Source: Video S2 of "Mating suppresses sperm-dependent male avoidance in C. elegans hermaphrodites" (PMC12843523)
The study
The author films one hermaphrodite (or female) and one male together on a small bacterial lawn, and uses automated image analysis to measure their speed when apart and when in contact, comparing animals of different reproductive state.

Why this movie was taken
It is the wild-type example. A young adult N2 hermaphrodite, grown without males, is placed with an adult him-5 male (strain CB4088) on a low-peptone agar plate with a thin lawn of OP50 bacteria. The larger animal is the hermaphrodite, the smaller the male. There is no fluorescent marker; the images are grey-scale camera views of the plate. The large faint circle is probably the edge of the lawn, but it is not labelled. Recordings were made at one frame per second for 60 min; the movie keeps only moments when the animals are in proximity, so time is not continuous, and plays at 20x speed. No clock is printed. Scale bar 1 mm.

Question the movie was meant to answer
How do the hermaphrodite and the male move when they are near each other and when they touch, and does the hermaphrodite's speed differ between being alone and being in contact?

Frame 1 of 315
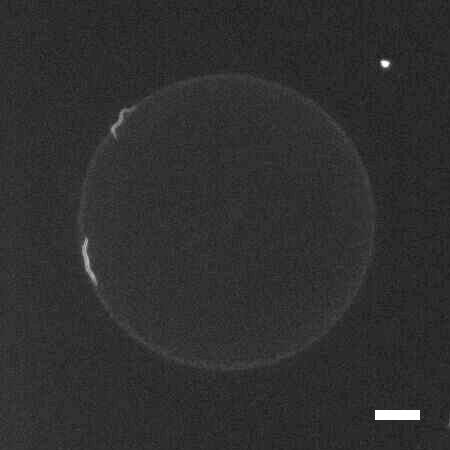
Two animals share one food patch, and what each does next depends on how it senses the other. Both crawl by passing dorsoventral bends along the body wall muscles, with motor neurons setting the rhythm and food and touch tuning its speed. In other work, males find mates partly through secreted pheromones. On contact, a male presses the sensory rays of his tail to the partner, backs along her, turns at her ends and searches for the vulva. A young hermaphrodite carries her own sperm and can reproduce without him, so she may have little need to cooperate. The experiment asks whether his touch changes her locomotion.

At the moment the animals are apart, with a gap of about 2 mm, so neither can be touching the other. The hermaphrodite, about 1 mm long and thicker, lies in a shallow curve along the probable lawn edge; the smaller male, also at the edge, holds sharper bends. Worms often gather at lawn borders, where bacteria tend to be thicker, so shared feeding preference probably explains their positions without any attraction. His bends suggest active crawling or turning, but one frame cannot give either animal's speed, and head and tail are not resolved.

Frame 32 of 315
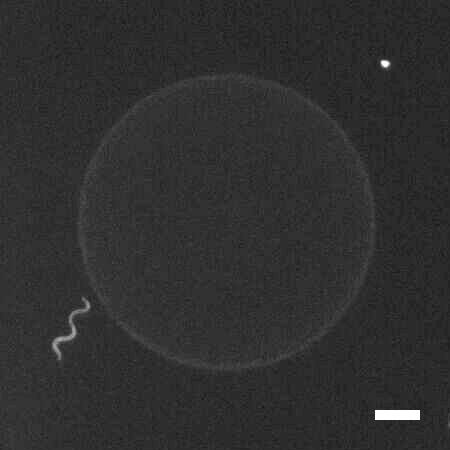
The male has found the hermaphrodite, and after about 15 s of contact she departs fast with him still attached. She first crawls about half a body length toward him (0.5 mm in 3 s, assuming 1 s frames) and then stops, while he follows the lawn edge toward her at about 0.24 mm/s. The encounter is therefore not his approach alone, though a shared preference for the edge could explain it without attraction. He overlaps her nearer end, lies along her length, and a tight hook then forms at that end. This fits male scanning and turning, although his tail is not resolved.

She barely shifts during this contact, then moves off with her other end leading, away from the hook. Because she had approached with the hooked end first and no turn of her own is seen, one of her two moves is probably backward crawling. The pair reaches about 0.3 mm/s within 2 s, while still at the food edge, so loss of the food's slowing effect cannot explain the start. It then leaves the bacteria as a wavy chain about 2 mm along its length, too long for one worm; the thicker leading part is probably her, with the male trailing. Touch-sensing neurons probably drive her locomotor circuit, perhaps as escape. Copulation is not visible.

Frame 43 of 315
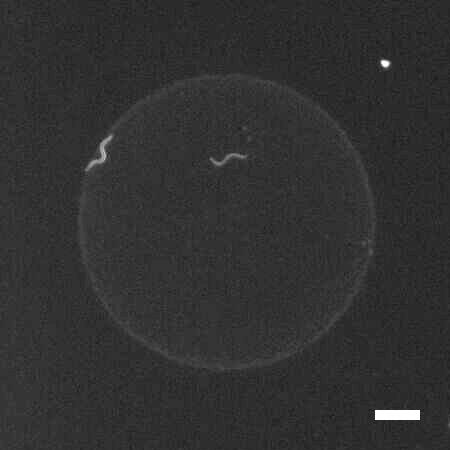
The male loses the hermaphrodite as she outruns him, so this contact ends without visible copulation. The joined pair keeps crawling away from the food at roughly 0.25 mm/s, assuming 1 s frames, then splits in two. The thicker leader is the hermaphrodite, which supports the earlier reading. She crawls on to the field's edge and folds there into a deep turn, so her escape run is short. The male stalls with his near end curled where they had touched, then straightens and crawls back toward the lawn with his other end leading.

Males in other work back along a partner with the tail rays pressed to her (PMC2715377), so he was probably trailing tail-first and switched to forward crawling once ray input stopped. His head and tail are unresolved here. Her continued travel shows she was propelling herself, but off the bacteria, escape from touch and faster crawling without food remain entangled.

Both animals then appear on the lawn about 2 mm apart, she at its edge and he inside. They moved too far for consecutive frames, so their return was cut. A few small fixed specks now lie on the food; they may be self-fertilised eggs she laid during the missing time, though debris is possible.

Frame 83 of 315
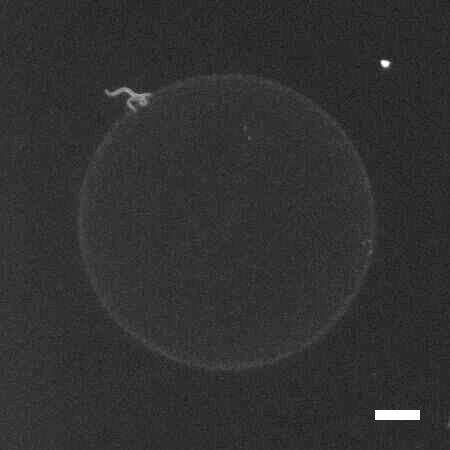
The male finds the hermaphrodite again, and she breaks into a fast run only after about 17 s of contact. She stays nearly still at the lawn edge while he crosses the food at about 0.25 mm/s (assuming 1 s frames). His front end meets the middle of her body, then slides along and past one of her ends. He draws back until his body lies along hers, and a hook forms at her opposite end. That sequence fits turning his tail onto her, backing along her and turning at the end in search of the vulva, though his tail is unresolved.

She holds her place throughout this scanning, then leaves abruptly away from the hooked end, covering about 1 mm at roughly 0.3 mm/s along the edge. The pair stalls and slips back a little, then bursts forward again at 0.3–0.4 mm/s and crosses off the lawn, where one animal's end splays free and the bodies tangle. Because the first burst begins and runs at the food border, leaving food cannot explain it, which strengthens touch-evoked locomotion. Her touch neurons probably switch her from dwelling to crawling, but spontaneous roaming could coincide. The male keeps contact so far; copulation is not resolved.

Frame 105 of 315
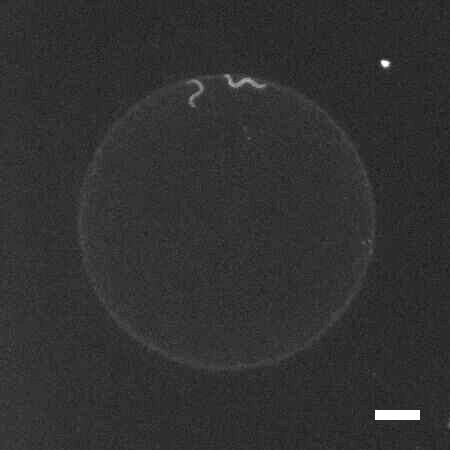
The male loses the hermaphrodite a second time, and she keeps running after his touch ends. The tangle resolves into two animals. The thicker hermaphrodite bends into a deep U at the border, probably a turn, then heads into the lawn at about 0.25–0.3 mm/s (assuming 1 s frames). She covers some 2 mm on bacteria, so leaving food cannot explain this run. Touch has probably put her locomotor circuit into a roaming state that outlasts contact, although spontaneous roaming remains possible.

The thinner male stays near the site of loss, looping and then coiling tightly. That fits a local search once ray contact ends, but his tail is unresolved.

Both animals then appear farther along the edge, having moved too far for consecutive frames, so time was cut. She now crawls toward him at roughly 0.13 mm/s, narrowing the gap to about 0.5 mm. Without contact she is not steadily avoiding him, and edge-following could explain her approach.

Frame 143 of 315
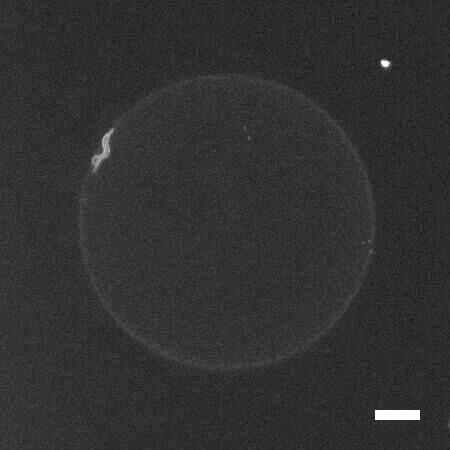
The hermaphrodite crawls into the male's reach, and he takes hold as she passes, so this encounter starts with her movement. She is already travelling along the lawn edge at about 0.12 mm/s (assuming 1 s frames) when her leading end touches the nearer end of the male. He folds into a closed loop beside her while she keeps crawling past. He then joins her rear half, with the rest of his body trailing free. The fold probably brings his tail onto her, as in the male's response to contact.

He soon lies along her length and their bends match, so he stays aligned while she moves. She may quicken to about 0.15 mm/s as he attaches, but the pair then almost stops for about 5 s while the overlap is thickest at her rear. It moves on unevenly, averaging roughly 0.065 mm/s after he aligns. A small loop then forms at the leading end, which fits him turning there in search of the vulva; copulation is not resolved.

Here touch did not start her crawling, and sustained contact coincides with slowing. This weakens a simple touch-evoked escape; male drag or spontaneous slowing on food could explain it.

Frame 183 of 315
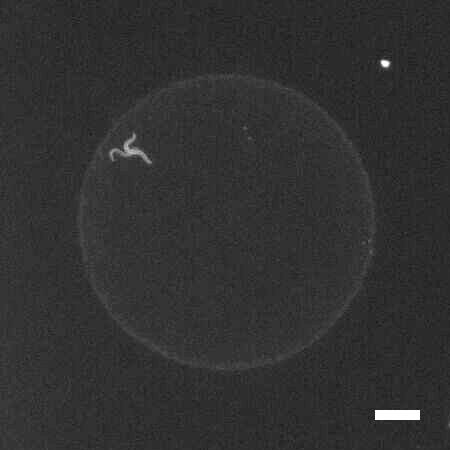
The hermaphrodite crawls on with the male attached, stops, then carries him back the way they came, so his grip survives a change of direction. The pair first barely shifts, then follows the lawn edge in a burst of about 0.2 mm/s (assuming 1 s frames) with their bends still aligned. It stops for about 8 s as the leading end thickens into a loop, probably the male turning there.

The pair then retraces its path and heads into the lawn at about 0.3 mm/s, as fast as her untouched runs, covering some 2 mm with the male aligned. Her former rear end leads and she shows no fold of her own, so she probably crawled backward. Touch near her head could have switched her to reversal, since anterior touch neurons trigger reversals in other work (PMC8827482), but head and tail are unresolved. Finally the pair shifts back again and the bodies splay into three arms, with a thin hooked arm probably the male's free end, so alignment is failing although contact persists.

The slowing noted earlier was temporary: sustained contact neither holds her still nor sets a steady speed. Copulation is not resolved.

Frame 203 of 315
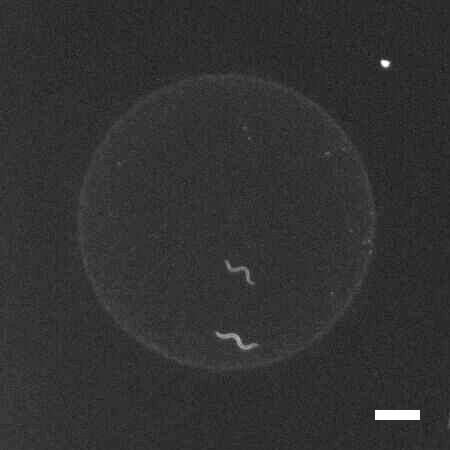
The hermaphrodite slips free of the male, backs into him again and then runs, so a third contact ends without visible copulation. She leaves the tangle at about 0.3 mm/s (assuming 1 s frames), opening a gap of about 0.4 mm. Within 2 s she slides back without a turn, touches the still-curled male and bends into a tight loop beside him. She then leaves in a new direction and holds about 0.3 mm/s for some 2.6 mm across the bacteria. Backward sliding, a deep loop and a new heading are the reversal and omega turn that worms use to reorient, also after touch (PMC3614513), though her head is unresolved. This is the second run to outlast contact on food, which strengthens a lingering roaming state over loss of food as its cause.

The male does not pursue; he coils near the lawn edge, again consistent with local search after losing tail contact.

Both then appear across the lawn, about 1.1 mm apart, after a cut. New specks on the food may be her self-fertilised eggs, laid meanwhile, which would fit her independence from mating.

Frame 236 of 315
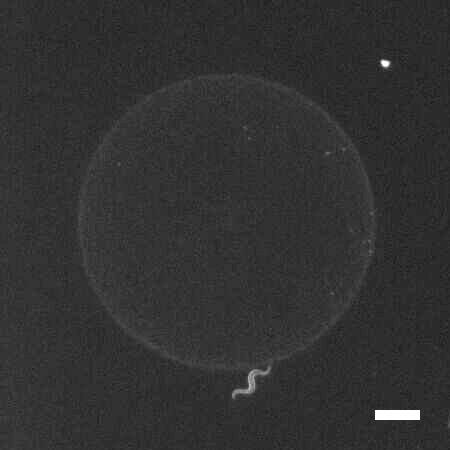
The male finds the hermaphrodite a fourth time, and her locomotion rises after a pause at first touch, as in his second approach. She is already creeping along the food at about 0.075 mm/s (assuming 1 s frames) while he crawls toward her at up to about 0.29 mm/s. He crosses her leading end head-first and overshoots the lawn edge, then draws back onto her, which fits backing with his tail rays. She barely shifts for about 8 s while he aligns with that half of her body.

The pair then moves along the lawn edge at about 0.15 mm/s while a loop shows at her trailing end. As the overlap thickens at her leading end, the pair doubles back. It pauses for about 5 s with that end still thick, then heads off the bacteria in the other direction at about 0.3 mm/s, their bends matched. Her first rise, to twice her untouched creep, and the start of her exit both occur at the food edge, which again favours touch-evoked crawling. Touch at her leading end could have triggered a reversal, but a quick turn would look similar here.

The male keeps his alignment throughout, and the thick ends fit his turns. Both times she moves off away from the thickened end. Copulation is not resolved.

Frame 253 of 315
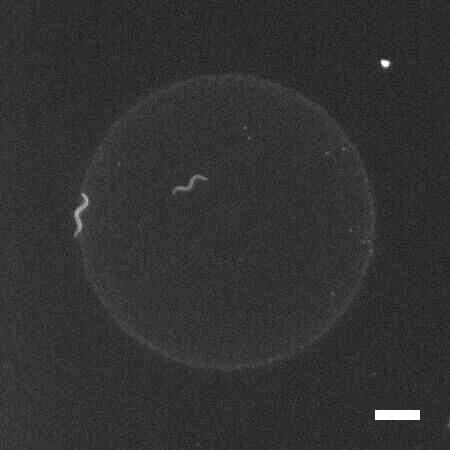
The hermaphrodite breaks a fourth contact and runs, then backs up past the male and folds into a deep turn. Just outside the lawn, the pair's progress stalls as a thick body folds into a ring, probably her deep turn, which would make it hard for the male to keep his tail aligned. The bodies then draw out into a chain and separate without visible copulation. The thicker hermaphrodite moves off at about 0.3 mm/s (assuming 1 s frames), while the male stays near the border, the end that last touched her curled into a small ring.

Within about 3 s she slides back along her course without turning, at roughly 0.3 mm/s, and passes almost within touch of him. She continues beyond him, slows and folds into a closed loop. Reversal followed by a deep turn is how worms change heading, so her return is better explained as reorientation than as attraction. Worms off food also often double back in this way. The male does not seize her; he uncurls and crawls onto the lawn edge as she passes.

After a cut, she lies at another part of the lawn edge and he is inside, about 2 mm apart.

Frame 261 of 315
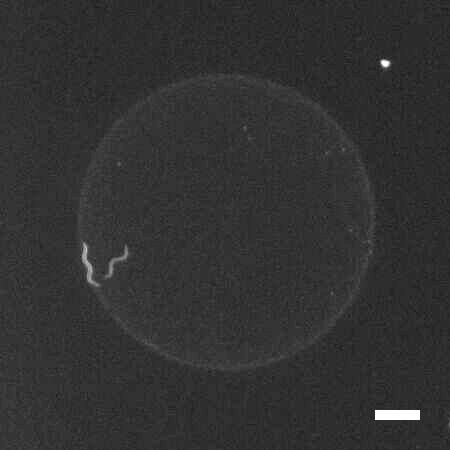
The hermaphrodite is roaming without any touch, and the male converges on her from inside the lawn. She follows the food edge steadily for about 1.1 mm at roughly 0.14 mm/s (assuming 1 s frames), as fast as in several earlier stretches of contact. So male touch is not needed for this pace on food. Her locomotor circuit may be in spontaneous roaming, or still aroused by an earlier contact, since the length of the cut is unknown.

The male crawls about 2.3 mm at nearly 0.3 mm/s, roughly twice her speed, with regular bends that suggest sustained forward crawling in search. His course is nearly straight and meets her path ahead of where she began, so he does not visibly steer after her. Pheromone sensing could still bias his heading, but chance crossing is also possible.

Her leading end now bends inward, about 0.25 mm from his. They have not touched, so the bend is probably ordinary crawling or steering.

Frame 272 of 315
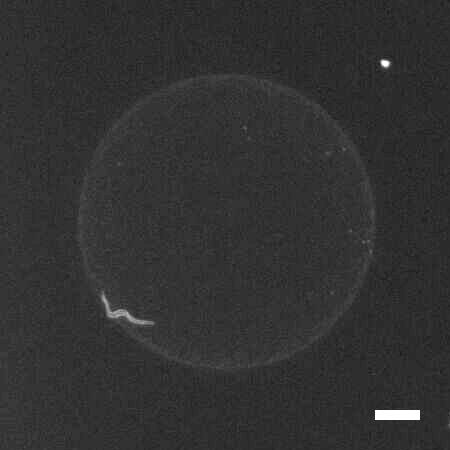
The male meets the hermaphrodite a fifth time, and she keeps crawling at almost the same pace through his first touch. She continues along the lawn edge at about 0.13–0.15 mm/s (assuming 1 s frames), so contact neither starts nor immediately speeds her locomotion. It finds her already roaming.

His approach direction gives the best view yet of his behaviour. His front end crosses her leading half and his body slides over her, until what should be his rear lies on her while his front hangs off the food. He then forms a small loop at her trailing end, which fits backing along her with the tail rays and turning there. The loop opens as he aligns with her, and the pair forms a chain about 1.6 mm long, doubled in the middle.

The pair then advances at roughly 0.2 mm/s, still on food. Continued ray contact may be adding touch-evoked drive, although straightening bodies could exaggerate this rise. Copulation is not resolved.

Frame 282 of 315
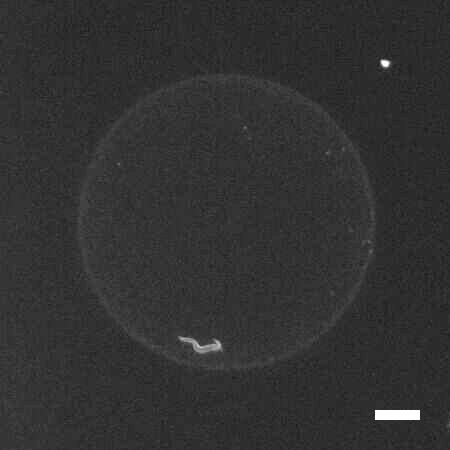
The male stays aligned with the hermaphrodite as she carries him along the lawn at a faster pace, and the pair slows as a hook forms at her leading end. They travel about 1.5 mm at roughly 0.2–0.25 mm/s (assuming 1 s frames), just inside the food edge, against about 0.14 mm/s when she roamed untouched. Because the rise lasts several seconds, body straightening alone is now an unlikely cause. Touch probably adds drive to locomotion already under way, although a spontaneous increase is possible.

His body draws up beside hers, shortening the chain to about one worm length, and their bends travel together. This fits his tail scanning from her trailing end, where he seemed to turn earlier, toward the leading one. The sharp hook there is probably his next turn, though her own bend could look similar. Progress then drops to roughly 0.05 mm/s, as it did during an earlier leading-end turn, perhaps because touch there inhibits her forward crawling. Copulation is not resolved.

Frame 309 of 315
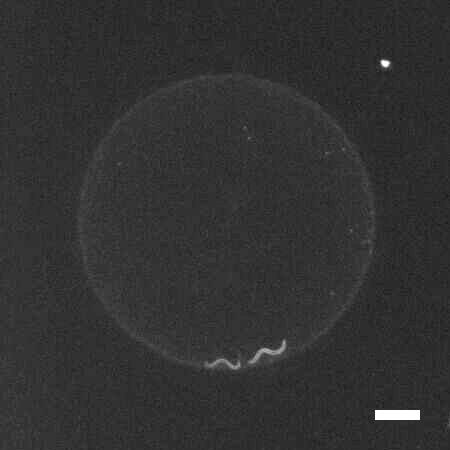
The hermaphrodite breaks free, backs into the male, and works free again, all on food and without visible copulation. The slowing at her leading end was brief. She draws out ahead of him and crawls off along the lawn edge at about 0.2 mm/s (assuming 1 s frames), while the male closes into a tight ring, again fitting local search after tail contact is lost.

Within about four seconds of parting she is back against him. Her leading end retreats about 1 mm at 0.25 mm/s with no fold, so she crawled backward, rear end first, onto the coiled male. Her own movement restored contact, which weakens sustained avoidance. Loss of food cannot explain this return, but a spontaneous reversal could.

The male re-engages and loops on her rear half for about 10 s, during which she gains almost no ground. He then straightens and loses hold, and she leaves in her earlier direction at about 0.1 mm/s. This gentler exit shows that separation does not require a fast run. This time he does not simply coil: he swings his far end, probably his head, around and crawls after her, closing the gap from about 0.4 to 0.15 mm. A male can therefore follow a partner who has just left, at least when she is slow and near.

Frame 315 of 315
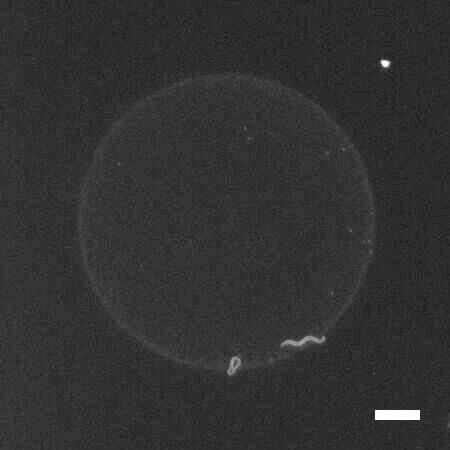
The hermaphrodite crawls away untouched, and the male gives up following and searches where he last came near her. She keeps her heading along the lawn edge at about 0.13 mm/s (assuming 1 s frames), widening the gap from roughly 0.15 to 0.9 mm. That is close to her earlier untouched roaming pace, so touch appears to have left no extra speed this time, and her runs after contact are not always fast.

The male folds, swings the end nearest her inward over the lawn, then slides back across the border with his other end first and coils into a ring, all within about five seconds. If the nearest end is his head, as his pursuit suggests, he turned away from her line and then backed up. The ring again fits local search.

Across the movie, male contact neither reliably holds her still nor always speeds her up, and no copulation is resolved. Her own sperm may make yielding unnecessary, but this single pair, filmed only in proximity, lacks a true alone baseline.

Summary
Two animals with different needs share one food patch. The male finds the hermaphrodite and scans her, probably with his tail rays, while her touch-sensing and locomotor circuits set whether she stays or crawls. Frame counts give times only within uncut stretches.

They start about 2 mm apart at the lawn edge (frame 1). Five main contacts follow, beginning near frames 10, 52, 109, 212 and 262. Four begin mainly with his approach; in the third she crawls into his reach. He lies along her and loops at her ends, which fits searching for the vulva. In contacts one, two and four she holds nearly still for about 8–17 s, then carries him off; in three and five she is already crawling. The pair ranges from a standstill to about 0.4 mm/s.

Every contact ends in separation (last near frames 38, 90, 193, 243 and 306), usually with her running at about 0.3 mm/s while he curls or coils nearby; the last exit is slow. No copulation is resolved. Her own sperm probably makes yielding unnecessary. In the companion movie of a sperm-defective *spe-26* hermaphrodite, the pair stays at 0.01–0.03 mm/s for long stretches of contact, but that is also a single pair.

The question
Partly answered. The male approaches at about 0.25–0.3 mm/s, aligns with her, and usually coils or stalls after losing her. The hermaphrodite does not stay still under his touch. On food she goes from rest to about 0.3 mm/s in contact (frames 26–30, 69–73), reverses at about 0.3 mm/s (173–181) and speeds up from about 0.14 to 0.2–0.25 mm/s while already roaming (261–279). Before contacts she moves at 0–0.15 mm/s, but after them she often runs untouched at 0.3 mm/s. She also slows or stops in contact (126–131, 165–172, 228–233, 295–305). Contact therefore alternates pauses with bursts. In other work, wild-type hermaphrodites alone on food mostly dwell (PMC10810530), which suggests the bursts are evoked. One pair, filmed only in proximity with cuts, gives no true alone baseline, and speeds assume 1 s frames.

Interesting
1. The pair pauses while the male loops at one of her ends, and she then usually bursts away from that end (frames 26, 70, 174, 234); at frame 283 she instead pushes on past it. In other work, posterior touch neurons drive sprints and anterior ones reversals (PMC8827482), so his tail position may set her direction. Confidence is moderate for the pattern and low for the cause, since heads are unresolved. Test: higher magnification, with *mec-4* hermaphrodites lacking gentle-touch response, which mate more often (PMC3789810).

2. The male usually coils where he lost her, and she sometimes backs into or past him (frames 187–192, 246–252, 291–295). Local search may pay if partners reverse. Once he instead turns and follows her to within 0.15 mm (306–309). Coiling is clear; her returns look like ordinary reversals, two of them followed by a deep turn, rather than attraction. Test: compare her reversal rate with the male present or removed after contact, and male search after ray neuron ablation.

3. Fixed specks appear on the lawn in two batches, both across cuts: none before frame 43, about five from then, and about eight more from frame 203, persisting to 315. They may be self-fertilised eggs, so she may keep laying between encounters. Confidence is moderate; debris is possible. Test: inspect or hatch them, and genotype the progeny for paternity.

